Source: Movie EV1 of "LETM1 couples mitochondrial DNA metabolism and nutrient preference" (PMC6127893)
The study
The authors compare primary skin fibroblasts from healthy people and from patients with Wolf–Hirschhorn syndrome, most of whom lack one copy of LETM1, and also silence LETM1 in HeLa cells. They examine mitochondria, mitochondrial DNA and the use of different nutrients.

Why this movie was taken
It follows fibroblasts after a change of carbon source. The cells are taken to be control (healthy donor) fibroblasts; the file has no full caption, and which control line is not stated. They were grown to about 40-50% confluence, washed, and put in medium without glucose or pyruvate, with 0.3 mM of the ketone body β-hydroxybutyrate, changed every 48 h. Single panel, phase contrast, no fluorescent marker, IncuCyte live imager. The printed clock runs from day 0, 2:00 to day 7, 23:00, roughly 1 h per movie frame (the methods state images every 3 h). Scale bar 300 µm; printed field 1.70 x 1.27 mm.

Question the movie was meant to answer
How do the number, shape and behaviour of these cells compare over time in this medium?

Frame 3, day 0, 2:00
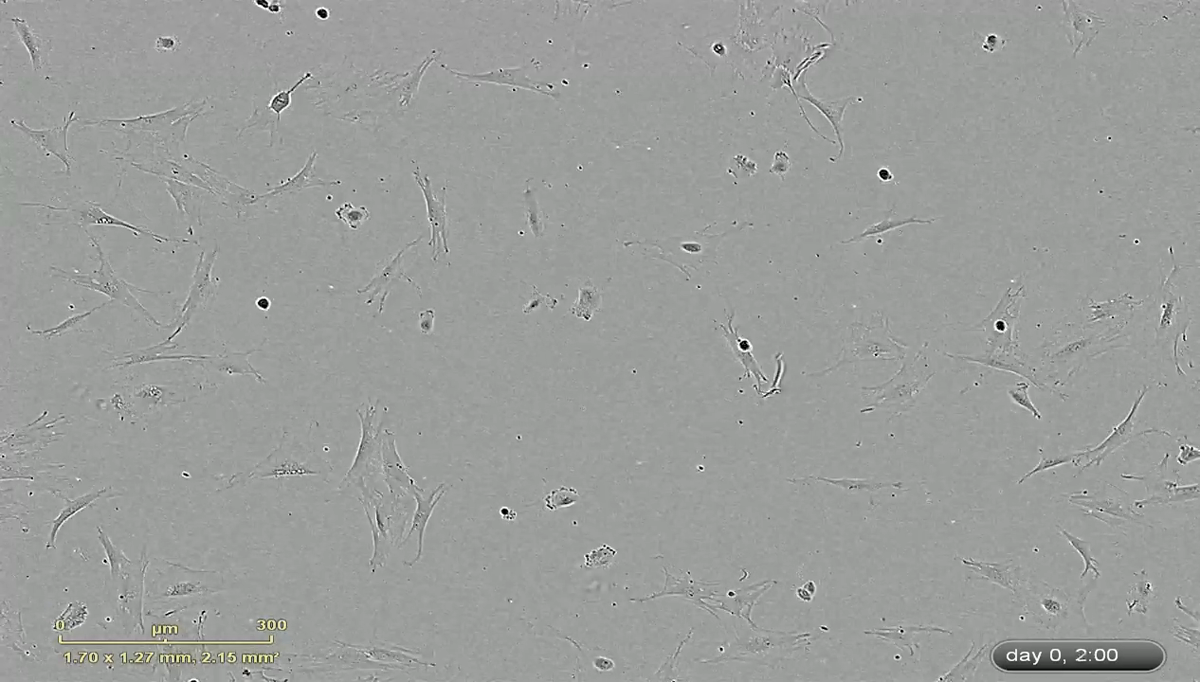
Dermal fibroblasts normally spread on a substrate through focal adhesions and actin stress fibres, crawl, and divide until they crowd. In culture they draw heavily on glucose, which gives them glycolytic ATP as well as carbon for nucleotides and NADPH. Here that route is closed. β-Hydroxybutyrate must enter the mitochondria, be oxidised to acetoacetate and converted to acetyl-CoA, then burned by the TCA cycle and respiratory chain (PMC9694619). It yields energy but little net carbon for building new cells; glutamine, if the medium contains it, could help there. The experiment therefore asks whether mitochondria can sustain survival, motility and division. LETM1, an inner-membrane protein linked to ion balance and mitochondrial DNA upkeep, is presumably at normal dose in these cells.

Over the first two hours the fibroblasts are still settling onto the substrate. At 0:00 many are compact, dark or ringed by a ragged edge; by 2:00 several of these have flattened and drawn out processes, so most cells are now spindles or broad, thin cells with granules around the nucleus. This early spreading already needs ATP for actin and adhesion turnover, which cells can still meet from stores. The cells lie singly or in loose groups with much bare substrate, apparently sparser than the stated 40–50% confluence, so space is not limiting growth. A minority remain round or ragged and may be slow to settle, in mitosis or dying.

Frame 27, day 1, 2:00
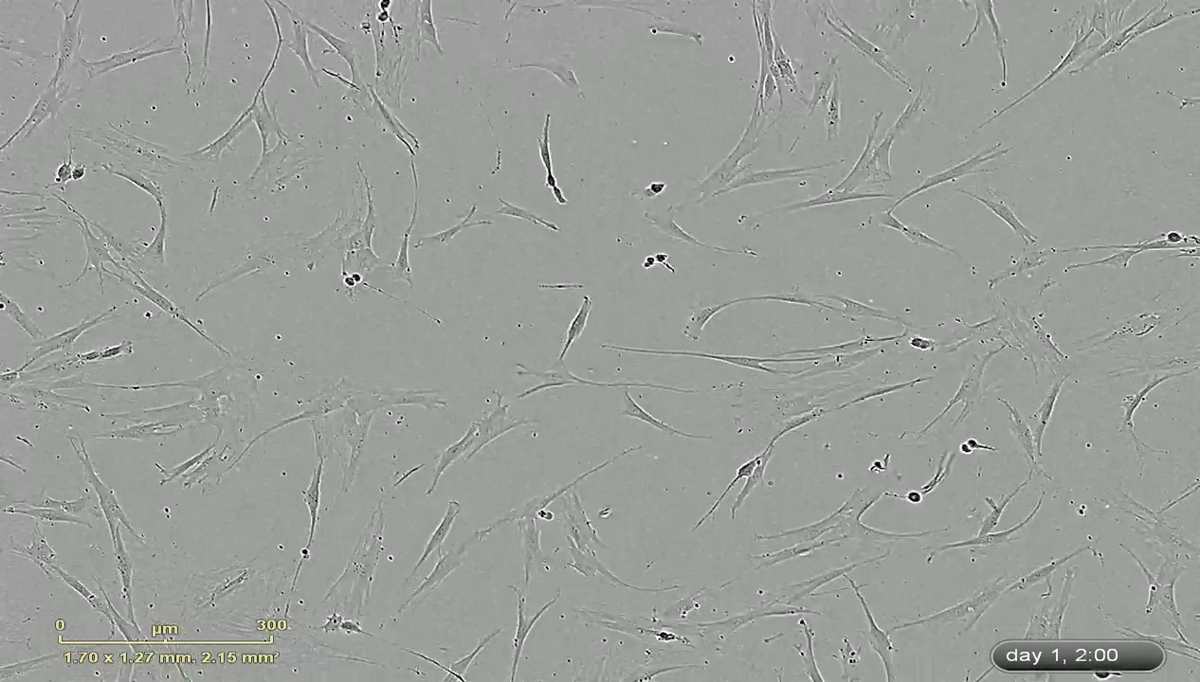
The fibroblasts get through their first day without glucose or pyruvate by finishing their spreading and by dividing. The textured, cell-covered part of the substrate nearly doubles, from about 20% to 36%, and the cells become longer, thinner and more often side by side. They are also crawling, since their positions and contacts change within hours, so they still make enough ATP to turn over actin and adhesions. Mitochondrial oxidation of β-hydroxybutyrate, and of glutamine or serum nutrients if present, could supply it; leftover glycogen and lipid may help.

Division is visible directly. At 9:00, for example, two touching dark pairs appear right of the middle, and an hour later each lies as two small, separate, flattening daughters. Most of the ragged or compact cells seen at the start are gone within a few hours, while spread cells increase, so many were probably just settling, though some may have detached. Immigration could also add to the count.

At day 1, 2:00 several dark, rounded cells and touching pairs appear together. They look like the earlier mitotic pairs, but dying cells can look similar, and their outcome is not yet seen.

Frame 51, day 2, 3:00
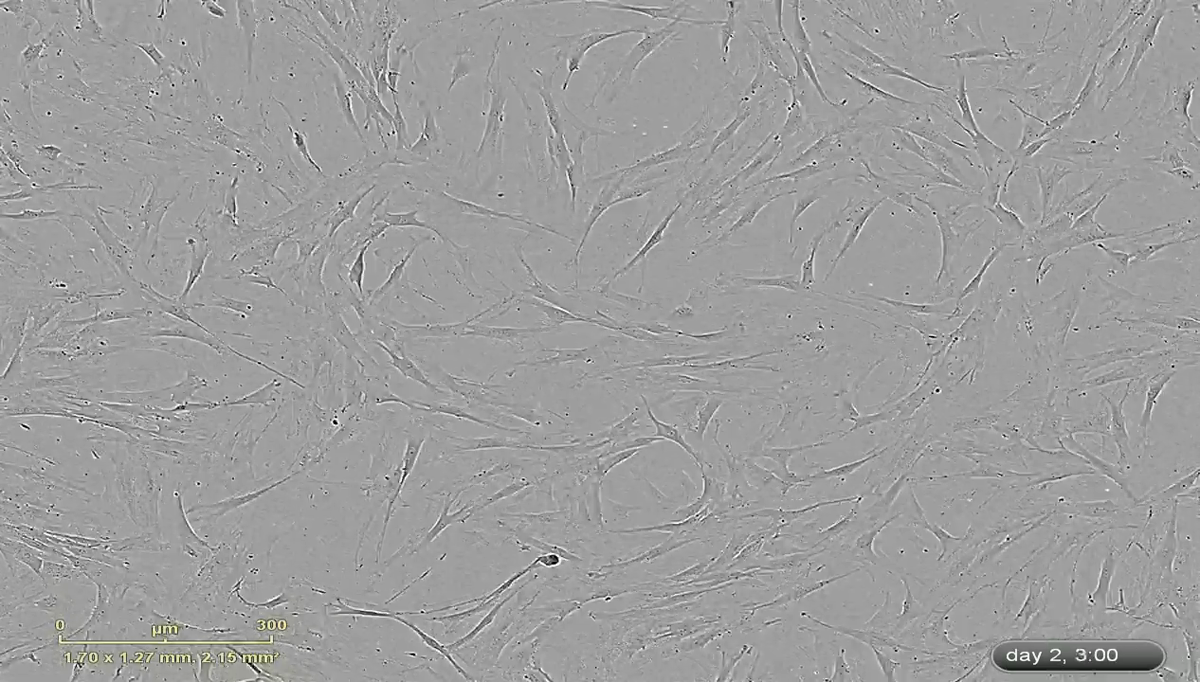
The fibroblasts are still multiplying through their second day without glucose: spread cells clearly outnumber those of a day earlier, and many open gaps have filled. The dark, rounded pairs seen at day 1 settle the earlier doubt, because within one to two hours they flatten into small spread daughters. New round cells or pairs keep appearing elsewhere and vanish just as fast. That brief rounding, with rising cell number and no build-up of shrunken remnants, favours mitosis over death for most of them, though an occasional loss or some immigration cannot be excluded.

Division needs nucleotides, lipids and protein as well as ATP. β-Hydroxybutyrate probably supplies acetyl-CoA for respiration and lipid, while glutamine, other amino acids or serum, if present, and internal stores supply the rest.

The cells still crawl and change partners, but neighbours increasingly lie parallel in curved streams, as crowding fibroblasts do by contact guidance. At day 2, 1:00 the whole field jumps and then returns, and the clock skips an hour, which fits the medium change due at 48 hours. Few obvious round cells remain at day 2, 3:00. A wash can shake off loosely held mitotic cells, so this does not show that division is slowing.

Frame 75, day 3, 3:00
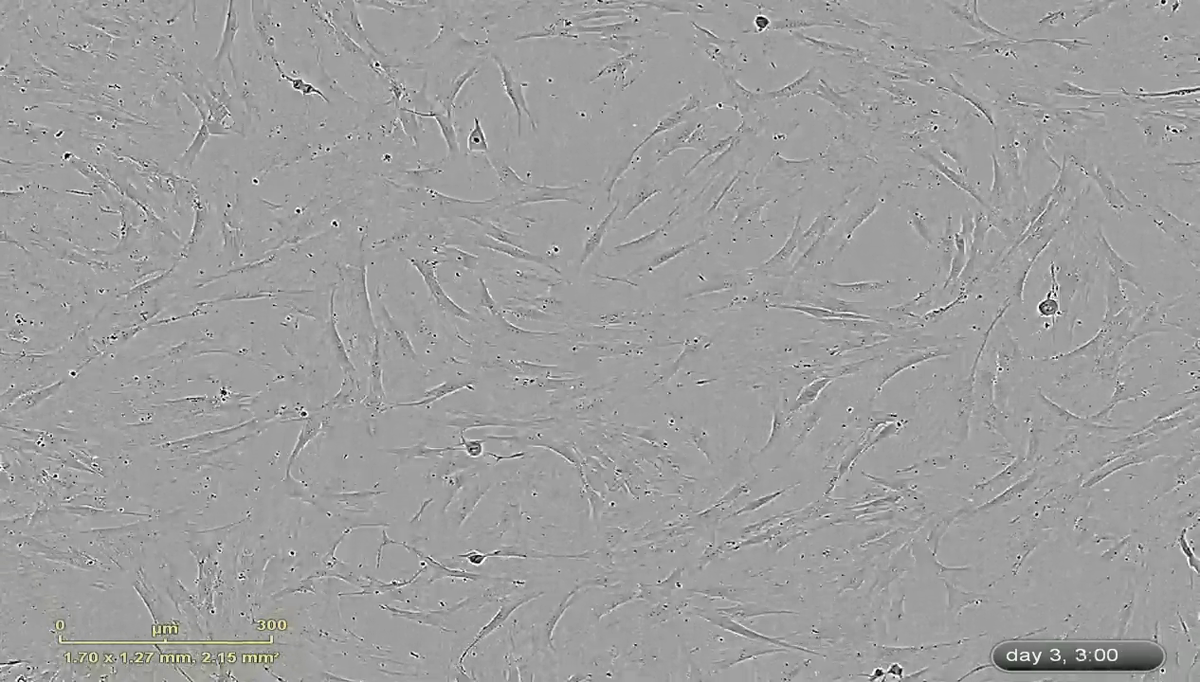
The fibroblasts keep cycling and crawling through their third day without glucose, so the few round cells at day 2, 3:00 did not mark a slowdown. Round cells stay scarce for a few hours after the probable medium change, then become about three times as frequent per frame from roughly 10:00 to 16:00, thin out again, and others follow by day 3. Many pairs flatten within one or two hours without leaving a matching pile of shrunken bodies, which again fits mitosis. Some round cells keep long, thin processes, as mitotic fibroblasts often do. Loss of mitotic cells in the wash, a brief hold-up of the cycle, or a push from fresh medium could produce such a dip and wave; one occurrence cannot separate them.

Cell cover rises less than on the day before, although gaps remain. Crowding, slower growth on limited biosynthetic carbon, or some loss could explain this. Dark specks are more numerous among the cells, and one granular, ragged body appears briefly, so a few cells may be dying; shed membrane or granules within cells could look alike. The sheet stays attached, spread and mobile, indicating adequate ATP.

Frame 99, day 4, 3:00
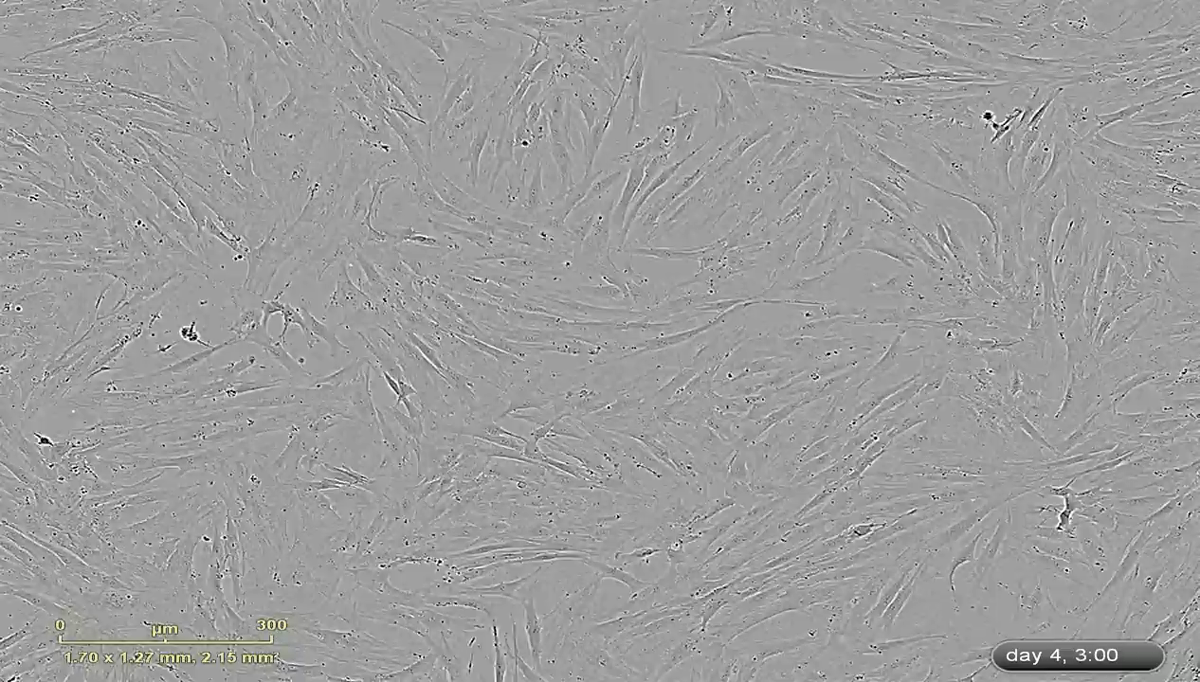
The fibroblasts have kept building cell mass through a fourth day without glucose: spread cells are clearly more numerous, and most gaps have narrowed or closed. That weakens my suggestion that growth was slowing by day 3. Round cells and touching pairs turn up at nearly every 4-hour step, in new places and mostly gone by the next, so division continues, apparently unsynchronised.

Leftover glycogen is unlikely to pay for this much growth. In other cultured cells lacking pyruvate, respiration supports division not only through ATP but by regenerating NAD+ for aspartate, and so nucleotide, synthesis; these mitochondria are probably doing the same.

Crawling cells also close space. One bare patch, still edged by stretched, concave cells at day 3, 19:00, fills over the next eight hours. Neighbours now align in longer, tighter streams. A few dark, ragged cells at day 4 may be respreading daughters or dying cells, but no widespread loss is visible.

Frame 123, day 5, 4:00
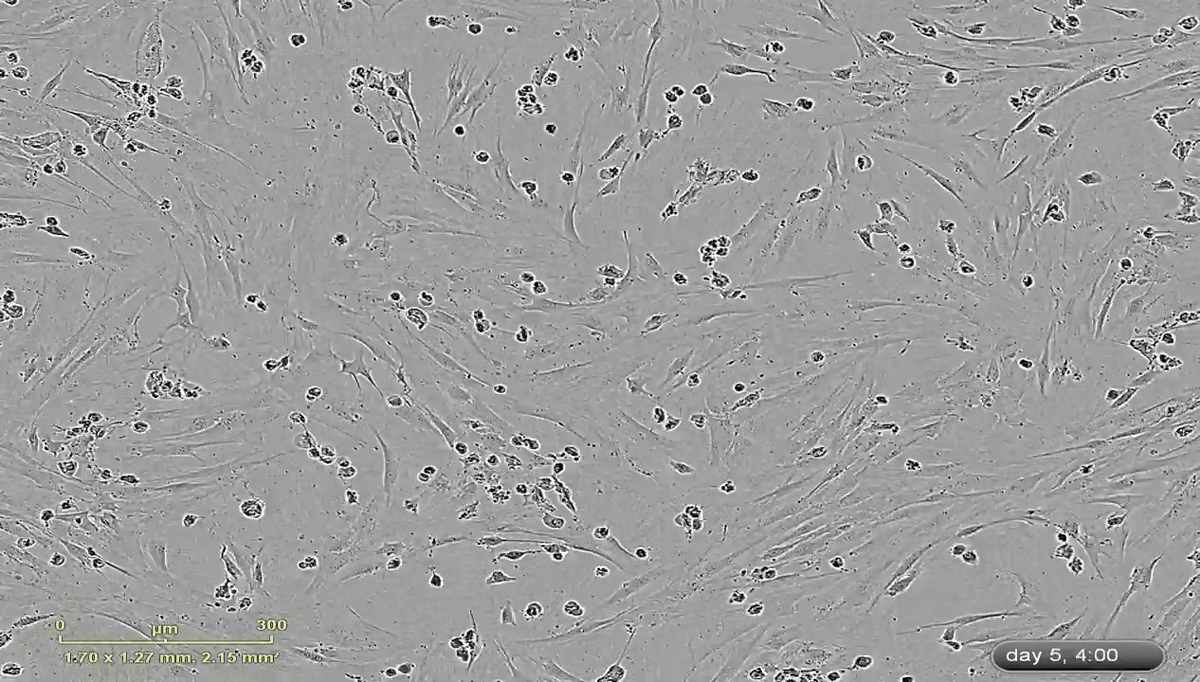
The culture turns from growth to death: fibroblasts are now retracting, rounding up and failing to respread. The first cells to round and stay round appear in small foci around day 4, 8:00 to 10:00. More foci appear at each following step: obvious rounded bodies rise from fewer than five at 5:00 to about 20 at 12:00, about 75 at 20:00 and about 165 by day 5, 4:00, when they are scattered through the whole sheet. Unlike the earlier mitotic rounding, these bodies persist. One touching pair sits almost unchanged for 16 hours, and others become lumpy clumps, suggesting blebbing or fragmentation. Apoptosis and necrosis cannot be told apart here.

Many neighbours remain spread and attached, but streams have thinned and gaps reopened, so the loss is uneven. The clustering may reflect local depletion or retracting cells pulling on one another.

The field shifts and the clock skips an hour between day 4, 3:00 and 5:00, as expected for the 96-hour medium change, so death begins some four to six hours after fuel was probably renewed. The change two days earlier was followed by divisions. Simple exhaustion of β-hydroxybutyrate is therefore a less likely trigger than spent internal stores, accumulated damage, crowding or stress from the change itself. Mitochondrial support of growth in this medium holds only for a limited period.

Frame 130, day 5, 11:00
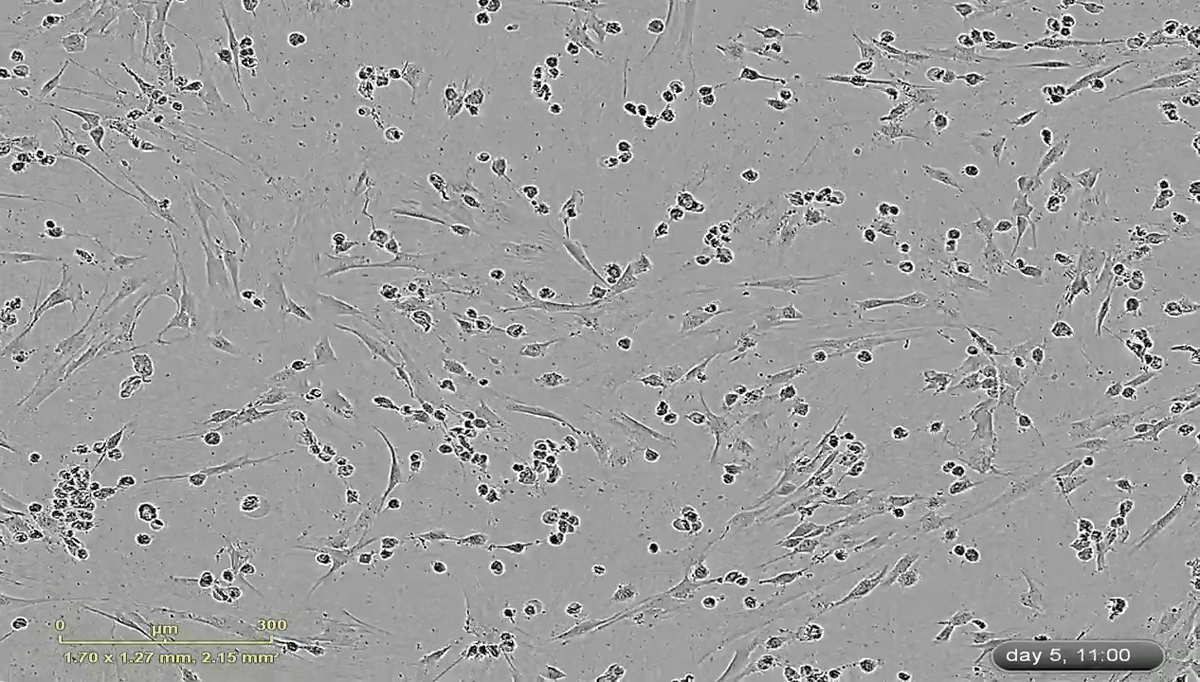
Death now spreads through the sheet within hours: many fibroblasts that were still spread retract to short, ragged forms or granular spheres, and the streams they formed break into isolated strands and clumps. Losing spread shape means adhesions and stress fibres are failing or being dismantled, probably as ATP and redox supply falls or as caspases cut the cytoskeleton.

Rounded bodies still persist, as in one chain that stays in place for all seven hours. A large round cell gains a thin, clear bubble within about two hours and keeps it, suggesting membrane ballooning and favouring necrosis, perhaps secondary to apoptosis, in that cell.

Near the left edge, scattered bodies and a neighbouring clump draw together into one tight cluster. Dying cells are unlikely to crawl there, so retracting neighbours or shared matrix probably pull them. This supports traction for part of the clustering noted earlier, without excluding local depletion or drift.

Some fibroblasts remain stretched and attached, so cells differ in reserves or tolerance.

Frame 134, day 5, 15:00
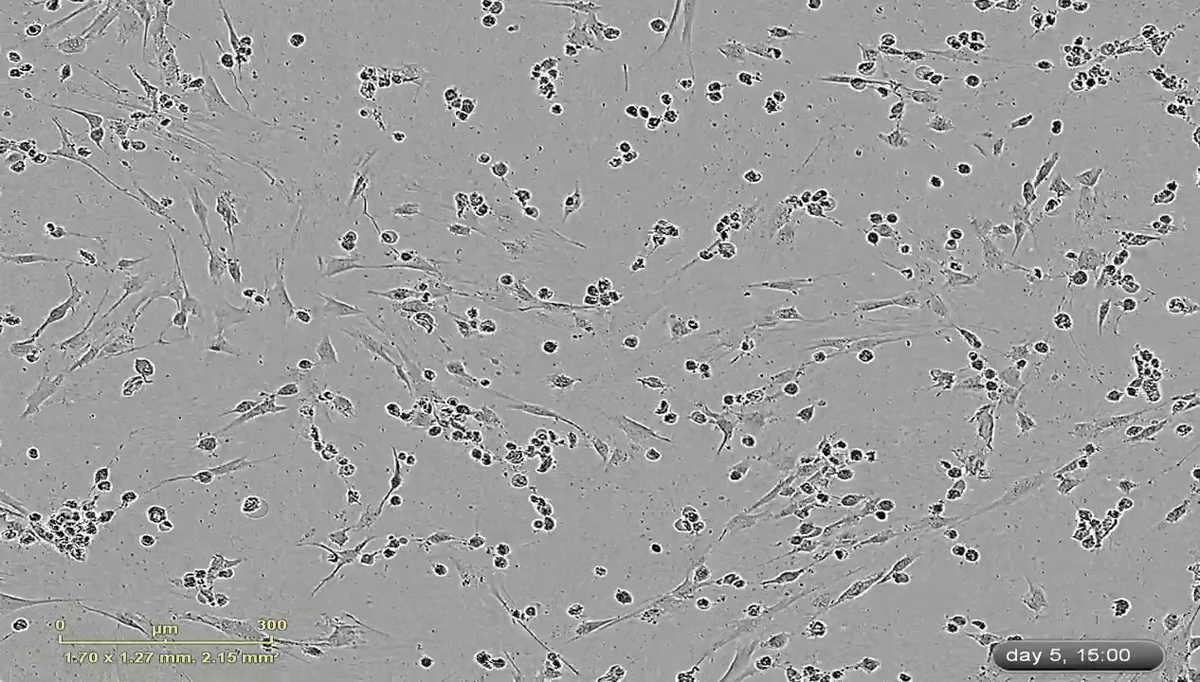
The fibroblasts keep dying one by one, and several of the collapses are abrupt. In the middle of the sheet, a spindle cell and a spread neighbour, both touching rounded cells, lose their extended shape within about two hours. By 14:00 a tight knot of round bodies sits there and has not respread an hour later, with a thin residual strand where the spindle lay. Nearby, a flat granular cell and an adjoining pair each go from spread to round within about one hour.

Such speed suggests that in these cells a threshold is crossed, rather than slow wasting. In apoptosis elsewhere, caspase-cleaved ROCK1 drives actomyosin contraction (PMC11139034), which needs ATP, so these cells may retain some energy as they retract. Passive adhesion failure remains possible, and a few recent round cells could be mitotic.

The knot forms where linked cells retract, supporting traction as a source of clusters. Some spindles persist almost unchanged, so tolerance still varies, while the ballooned cell stays put, consistent with being dead.

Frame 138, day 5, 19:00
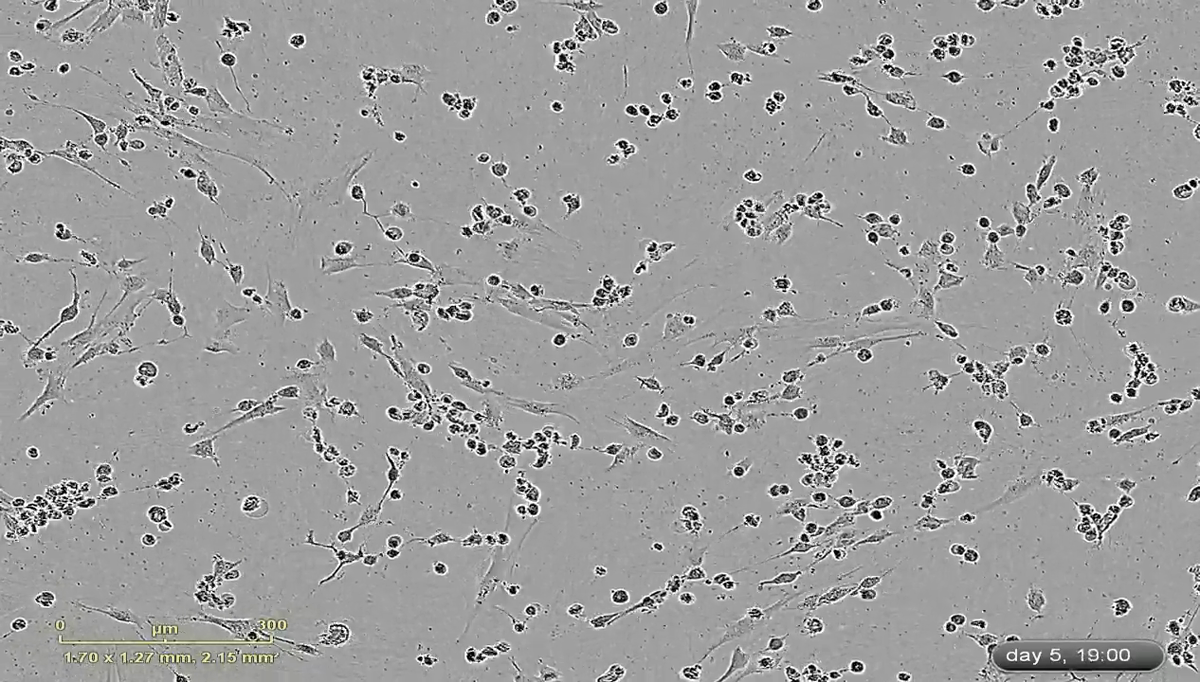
Death continues cell by cell, and its pace varies between neighbours. Beside the dense cluster at the left edge, a long spindle shortens over about four hours into a small knot of round bodies, still tied toward the cluster by a thin strand. The cluster stretches along the same line, further evidence that tension through retracting cells and strands rearranges dead bodies. By contrast, a spindle below it, still extended at 17:00, is a lumpy body by 18:00. Slow retraction probably reflects adhesions yielding one by one, and fast collapse a sudden contractile or adhesive failure.

A broad granular cell near the bottom edge ends as a large round body with a clear rim, probably a second ballooning, necrosis-like death.

Some fibroblasts still hold on: a ragged, rounded cell regains a triangular shape with processes, and a flat cell newly stretches out below the middle of the sheet. Pulling by neighbours could contribute, but rounding is apparently not always terminal, and some survivors probably retain enough ATP to remodel actin.

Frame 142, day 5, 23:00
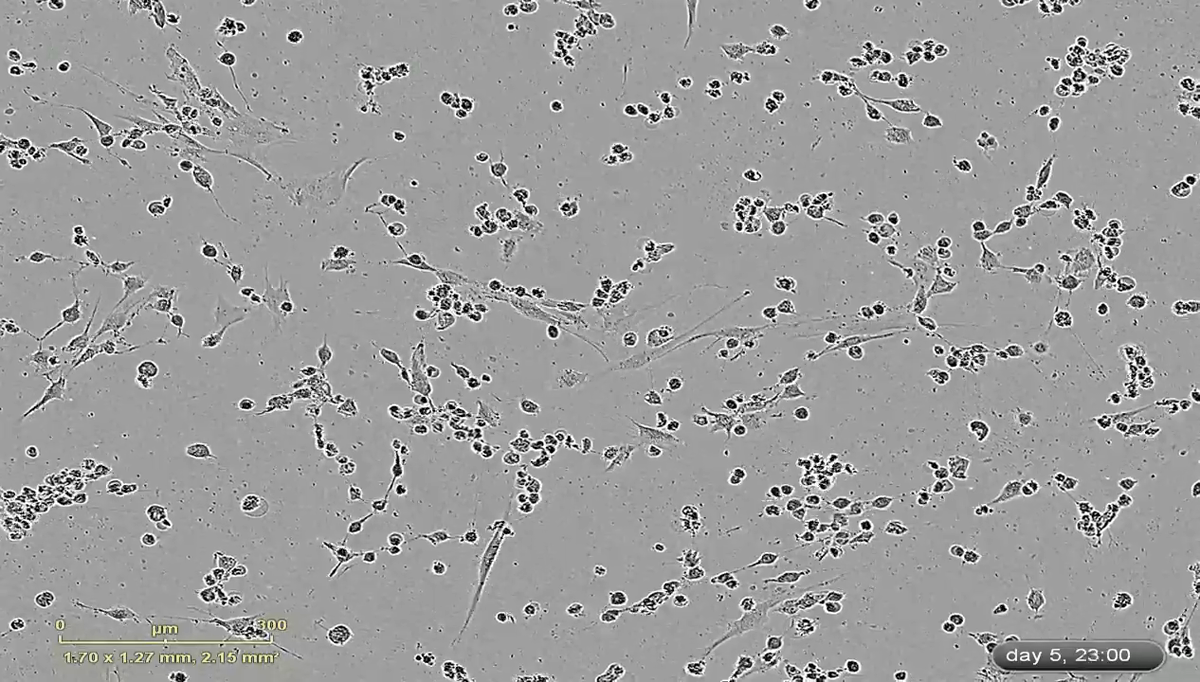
The sheet keeps losing spread fibroblasts, mostly by gradual retraction. A broad, thin cell tied to a small clump at the lower right draws in its long tail over four hours and ends as a short teardrop. Left of the middle, a stretched bridge between two cells parts by about 21:00; one end joins the neighbouring knot, the other becomes a compact oval. Adhesions probably yield while residual contractile tension pulls each cell in.

Two rounded cells on the right lose their dark outline and bright halo by about 22:00 and turn pale, with a fringe of fine spikes. Lower refractile density means they are thinner or leakier: they could be starting to flatten again, or their membranes could be failing as in secondary necrosis. Neither bursts or shrinks in the next hour, so the two cannot be separated.

The cell near the bottom edge lost its clear rim within an hour or two, so my necrosis-like reading there is less secure; the other ballooned cell persists.

A few fibroblasts hold out: a broad, concave-edged cell at upper left stays spread, while the one below the middle narrows to a denser spindle, still anchored but perhaps contracting.

